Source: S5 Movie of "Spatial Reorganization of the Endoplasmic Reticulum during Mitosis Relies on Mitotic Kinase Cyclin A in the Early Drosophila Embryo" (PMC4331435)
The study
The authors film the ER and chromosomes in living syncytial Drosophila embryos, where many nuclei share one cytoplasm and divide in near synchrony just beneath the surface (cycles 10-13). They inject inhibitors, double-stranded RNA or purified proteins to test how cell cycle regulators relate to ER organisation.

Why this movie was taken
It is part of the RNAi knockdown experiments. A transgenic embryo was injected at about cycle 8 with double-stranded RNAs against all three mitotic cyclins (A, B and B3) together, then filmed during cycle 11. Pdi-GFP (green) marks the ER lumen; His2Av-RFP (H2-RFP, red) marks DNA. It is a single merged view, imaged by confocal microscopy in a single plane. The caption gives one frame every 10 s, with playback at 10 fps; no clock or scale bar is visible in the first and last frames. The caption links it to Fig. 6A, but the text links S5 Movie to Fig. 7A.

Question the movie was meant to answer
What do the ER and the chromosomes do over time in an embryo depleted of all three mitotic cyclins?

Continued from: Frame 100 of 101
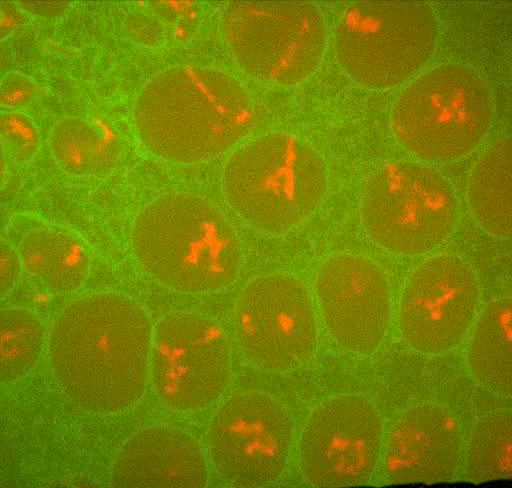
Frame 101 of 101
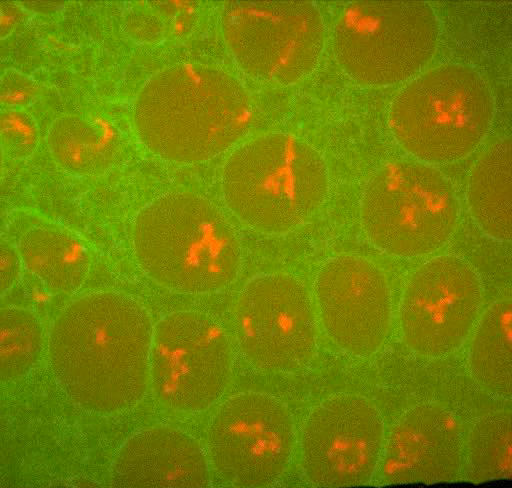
The nuclei end the movie closed and undivided at about 1,000 s, with chromatin still moving through the focal plane. In the nucleus whose strand ran inward from the envelope, the inner part disappears within 10 s, leaving a short stub at the nuclear edge and the far clump in place. The strand does not recoil or pull the clump along, so it probably tilted out of the plane rather than broke. The stub's fixed position modestly supports an envelope tether. In a neighbouring nucleus, a strand along one side brightens as another thins, again without a shared direction.

The ER shows no matching change: the layered Pdi-GFP band stays one-sided beside the indented nucleus, and rims elsewhere remain thin and unpolarised. ER and chromosomes thus both fail to show mitotic reorganisation, consistent with a shared need for cyclin–Cdk1. Because all three cyclins were targeted together, this movie cannot say which one the ER needs.

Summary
In this syncytium, nuclei share one cytoplasm and a continuous ER that also forms their envelopes. Mitotic cyclins normally activate Cdk1, which condenses chromosomes, opens envelopes near the poles and gathers ER around spindles. Here, nuclei were targeted for loss of all three cyclins and stayed closed for about 1,000 s, longer than the roughly 900 s wild-type cycle 11 in the same study.

Every well-focused nucleus kept a sharp Pdi-GFP boundary, and no aligned plate or anaphase appeared. Pdi-GFP contrast across the envelope weakened somewhat, more likely from out-of-focus ER or signal overlap than from leakage. Growth was uneven: several nuclei gained about 25–33% in cross-section, others little or nothing by the end. Import probably continued.

Chromatin was clumped from the start and stood out more strongly over the first 300 s. Individual shapes then opened and closed reversibly, probably by turning through the optical plane. The perinuclear rim strengthened by only about 5%, all around the nuclei, from focus or gradual ER gathering. Beside one small nucleus, an ER arc visible by about 800 s grew into a layered band. Nuclei drifted together, fastest near 500 s and almost still by the end, probably with cytoplasmic flow.

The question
With all three cyclins targeted, both ER and chromosomes fail to progress through visible mitosis. Frames 1, 40, 60, 78 and 101 show closed nuclei, clumped but unaligned chromatin and no ER accumulation at paired poles. The two chromatin groups in one nucleus never move apart; a thread between them was detectable for much of 400–680 s. In the wild-type movie, ER first concentrates around each nucleus, leaving ER-poor lanes between them, and then gathers at the poles. Neither step appears here. ER does change, through a slightly stronger unpolarised rim and a one-sided band, but neither resembles mitotic reorganisation.

The movie answers descriptively and clearly for the 1,000 s filmed, but only partly for mechanism. It shows no knockdown level or spindle marker. A shared need for cyclin–Cdk1 fits, and in the study's S6 movie added cyclin A is followed by ER rims, then polar ER, in drug-arrested embryos. Which cyclin the ER normally needs cannot be told here.

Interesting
1. Nuclei enlarge while chromatin fills little of each section. The clearest example, with a single chromatin spot, is about 30% longer by frame 101. Nuclei also keep enlarging in the study's drug-arrested embryo, and in other embryos arrested by cyclin knockdown with a Cdk inhibitor, DNA hardly re-replicates (PMC7608951). Import may therefore drive growth without matching DNA content. I am fairly confident of growth, less of its cause. Z-stacks with an import reporter, with and without import inhibitors, would test it.

2. Chromatin strands end at the nuclear edge in neighbouring nuclei, one keeping contact from about 610 s to the end. Telomeres or heterochromatin might be tethered there. Confidence is low to moderate, because one plane cannot prove attachment. Lamin and telomere or centromere markers in 3D would test it.

3. A layered ER band develops on one side of a small, indented nucleus (clearest in frames 86–101), near other small, cleft or horseshoe-shaped nuclei. Centrosomes or microtubules may gather ER locally; after such knockdown, centrosomes keep duplicating to about eight per nucleus (PMC7608951). The band is clear, its cause a guess. Imaging centrosomes and microtubules, then depolymerising microtubules, would test it.

